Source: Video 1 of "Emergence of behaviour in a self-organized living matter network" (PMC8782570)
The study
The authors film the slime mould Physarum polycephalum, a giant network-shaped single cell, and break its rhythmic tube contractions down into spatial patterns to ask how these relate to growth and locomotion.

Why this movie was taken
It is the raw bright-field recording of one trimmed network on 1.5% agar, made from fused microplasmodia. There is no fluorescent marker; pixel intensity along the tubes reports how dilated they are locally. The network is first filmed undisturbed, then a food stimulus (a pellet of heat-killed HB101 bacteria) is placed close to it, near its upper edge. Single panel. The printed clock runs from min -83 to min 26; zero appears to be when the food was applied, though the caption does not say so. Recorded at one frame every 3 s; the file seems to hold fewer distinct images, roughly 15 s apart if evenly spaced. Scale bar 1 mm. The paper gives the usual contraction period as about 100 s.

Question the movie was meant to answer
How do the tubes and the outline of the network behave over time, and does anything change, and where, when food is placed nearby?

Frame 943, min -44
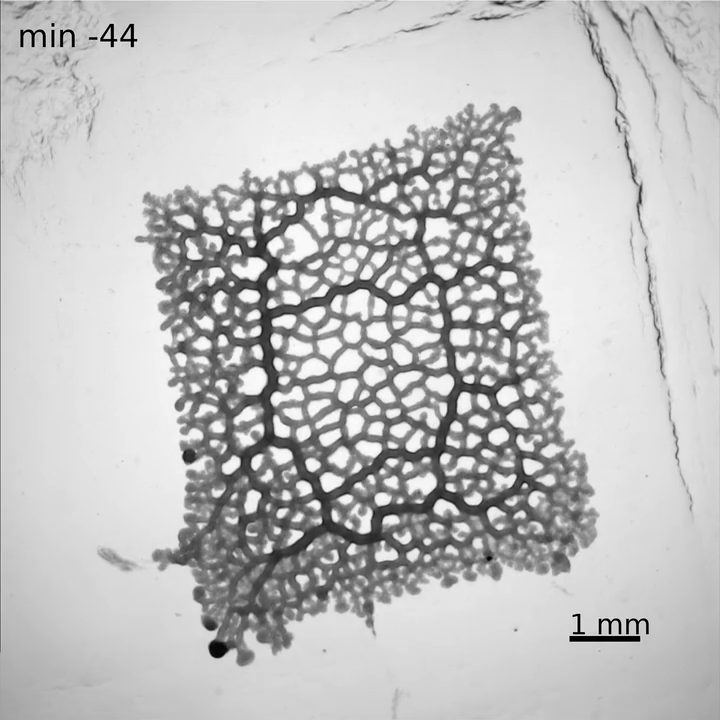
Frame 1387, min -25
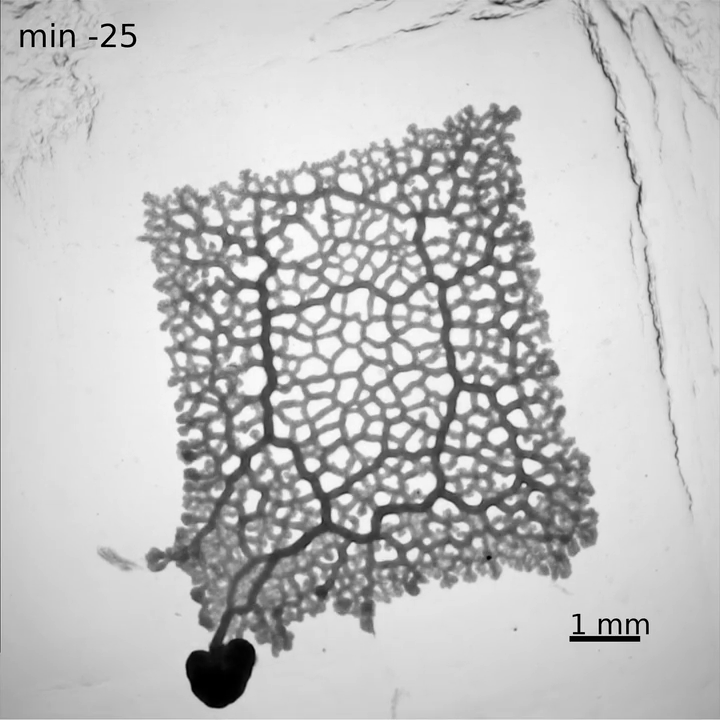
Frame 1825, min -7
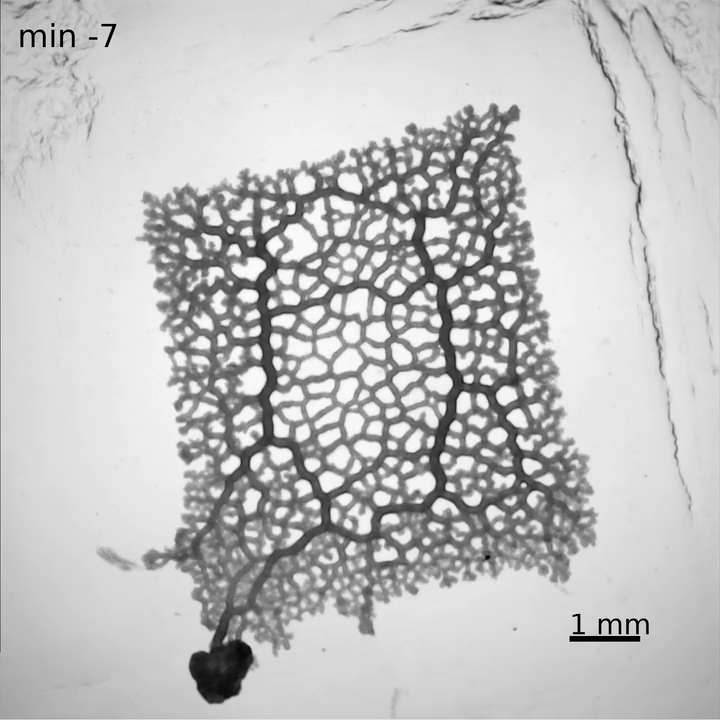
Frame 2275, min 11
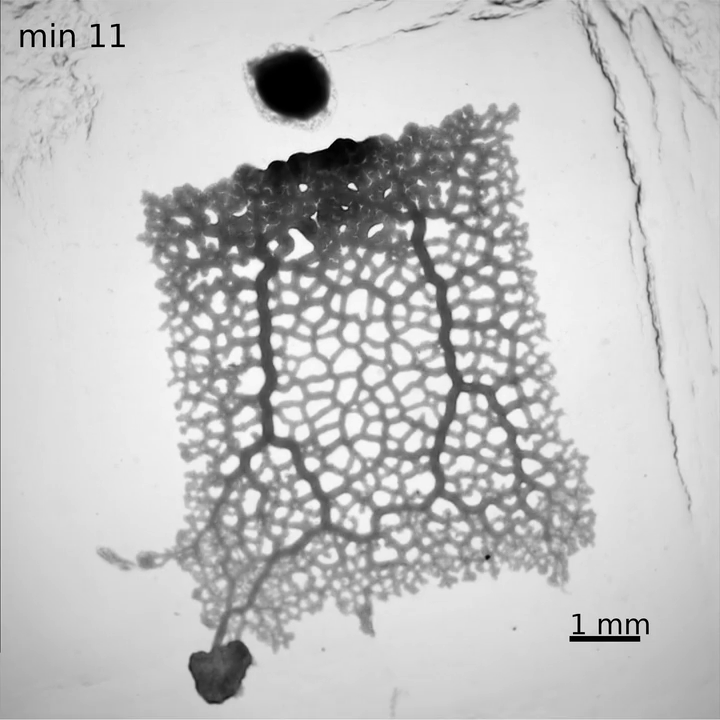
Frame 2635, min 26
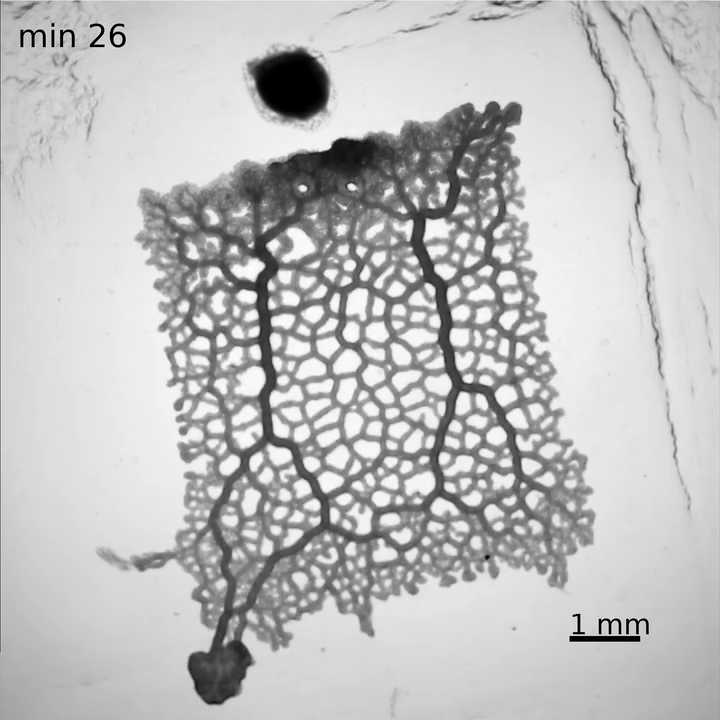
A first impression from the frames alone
The spontaneous and food-triggered surges follow a similar fill, stall and partial-drain course. Frames: without food the corner fills over roughly 12 minutes, peaks near min -27 and gives back part of its volume within several minutes. With food the margin fills over roughly 8 minutes, stalls near min 9-10 and has clearly thinned by min 17. Both become nearly opaque while the rest of the cell pales. Inference: food may set where and when a built-in cycle of cortical softening, overfilling and contractile recovery starts, without specifying the cycle itself. Only one example of each is available.

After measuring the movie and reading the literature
Slime mould surges partly drain, with or without food
In one slime-mould network, an outgrowth that arose without food and a swelling triggered by food each filled within about ten minutes and then gave roughly half of their excess back to the cell, but the food swelling filled about twice as fast and a second specimen shows no common timetable.

The tests that would decide cause cannot be run here: there are no repeats of either surge in the same network, no food-free control, and no measure of stiffness or pressure. One test that could be run weakened the claim. With a common region, the two drains agree only to RMS 0.07-0.10, and in tissue far from both sites the recovery after food is slower (62 against 49% of the deficit left at 15 min).

What is seen is firm. A Physarum plasmodium is one cell with a nearly fixed amount of cytoplasm, so a region that swells must be filled from the rest. In Video 1, 2 of 2 large surges fill, pause for about five minutes and partly drain. The lower-left lobe, before food, began near min -39, peaked near -30 and settled near half of its excess. The food-facing margin began near min 3, peaked near 9 and lost about 60%. Clock, background and mass balance rule out a simple artefact. The margin thinned without shrinking in outline.

Several measurements go against a shared course. The food surge filled about twice as fast (4.2 against 8.1 min). About half of the corner region is black at its peak, so its own curve depends on the floor assumed. Contraction amplitude rose in the margin but fell in the corner.

Video 2, a single tube, gives three end swellings. All rise, pause and drain in part or whole, but rises span 12 to 26 min and 24 to 76% of the excess remains after 15 min. Of its two unstimulated/food pairs one matches and one does not; the matching unstimulated swelling drained almost entirely after food was present. A fixed timetable is therefore not supported over these five swellings in two specimens.

I infer a hydraulic account: a limited pool ends filling and part flows back, while food sets place and onset and comes with a larger, faster fill. What ends filling, and whether softening starts it, is untested. Coincidence of two ordinary humps remains a serious rival.

The source paper plots both events separately as area. It shows the corner's partial decline, but the margin appears as a lasting plateau; the other figures opened do not compare them. The nearest outside paper opened, PMC6478327, already models local softening by internal or external cues. What remains new is small: the margin's hidden thinning and a side-by-side timing of one surge of each kind.

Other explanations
(1) A built-in cycle of softening, overfilling and contractile recovery with its own schedule: about 15%. For: surges occur without food. Against: timings vary widely; relative oscillation amplitude rises in the margin (about 0.03-0.05 to 0.085) but falls in the corner (0.15 to 0.05, partly clipping), so no common softening signature.
(2) Separate causes giving similar humps by coincidence, e.g. cue equilibration or adaptation at the food, competing pull elsewhere for the corner: about 27%. For: n=1 each; different distant-tissue recovery; the corner loses a further share when food comes (2,720 to about 1,500), and in Video 2 the opposite end declines after food, so another sink can cause a drain. Against: the corner's first drain precedes any food.
(3) Artefact: below 3% for the drains themselves, but clipping makes the corner's own curve unreliable.
(4) Only sideways spread at the margin: not the whole story; the ring gained about 3k, the whole rest about 7k.

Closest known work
Nearest opened outside paper: PMC6478327 (passages), a Physarum circuit model in which internal or external cues soften the cortex locally and draw cytoplasm in. Same: proposed cause of filling for either kind of cue. Differs: mesoplasmodia; no aligned overfill and drain in the passages read.
PMC8782570 (source, passages and figures): the same events as separate area curves.
PMC10234634 (passages): veins grow or shrink under network-wide volume conservation, shear feedback delayed 1-3 min. Individual veins, no food comparison in passages read.
PMC7465517 (passages): excitable pseudopods with defined lifetimes; analogy only.
PMC3096608, PMC2729408 (abstracts only): attractants modulate a self-generated pseudopod cycle or bias its direction. Same idea, different organism.
Left as new: the margin thins by about 60% of its excess absorbance while its area stays flat, and a side-by-side timing of two events.

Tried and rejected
My earlier reading of 'nearly identical' drain curves: narrowed after the common-region and far-tissue tests. Exponential decay fits: tau 5.7-12.6 min, depending on region and measure. More unstimulated surges in Video 1: only small rim tips without network-wide depletion. Thresholded dark area as volume: exaggerates the margin's fall, understates the corner's. Clock compression as cause of the rise difference: clock even. Choice of baseline window: changes the common-region RMS only from 0.07 to 0.10. Video 2 near zero and after about min 85 contains a passing object; absolute values there not interpreted.

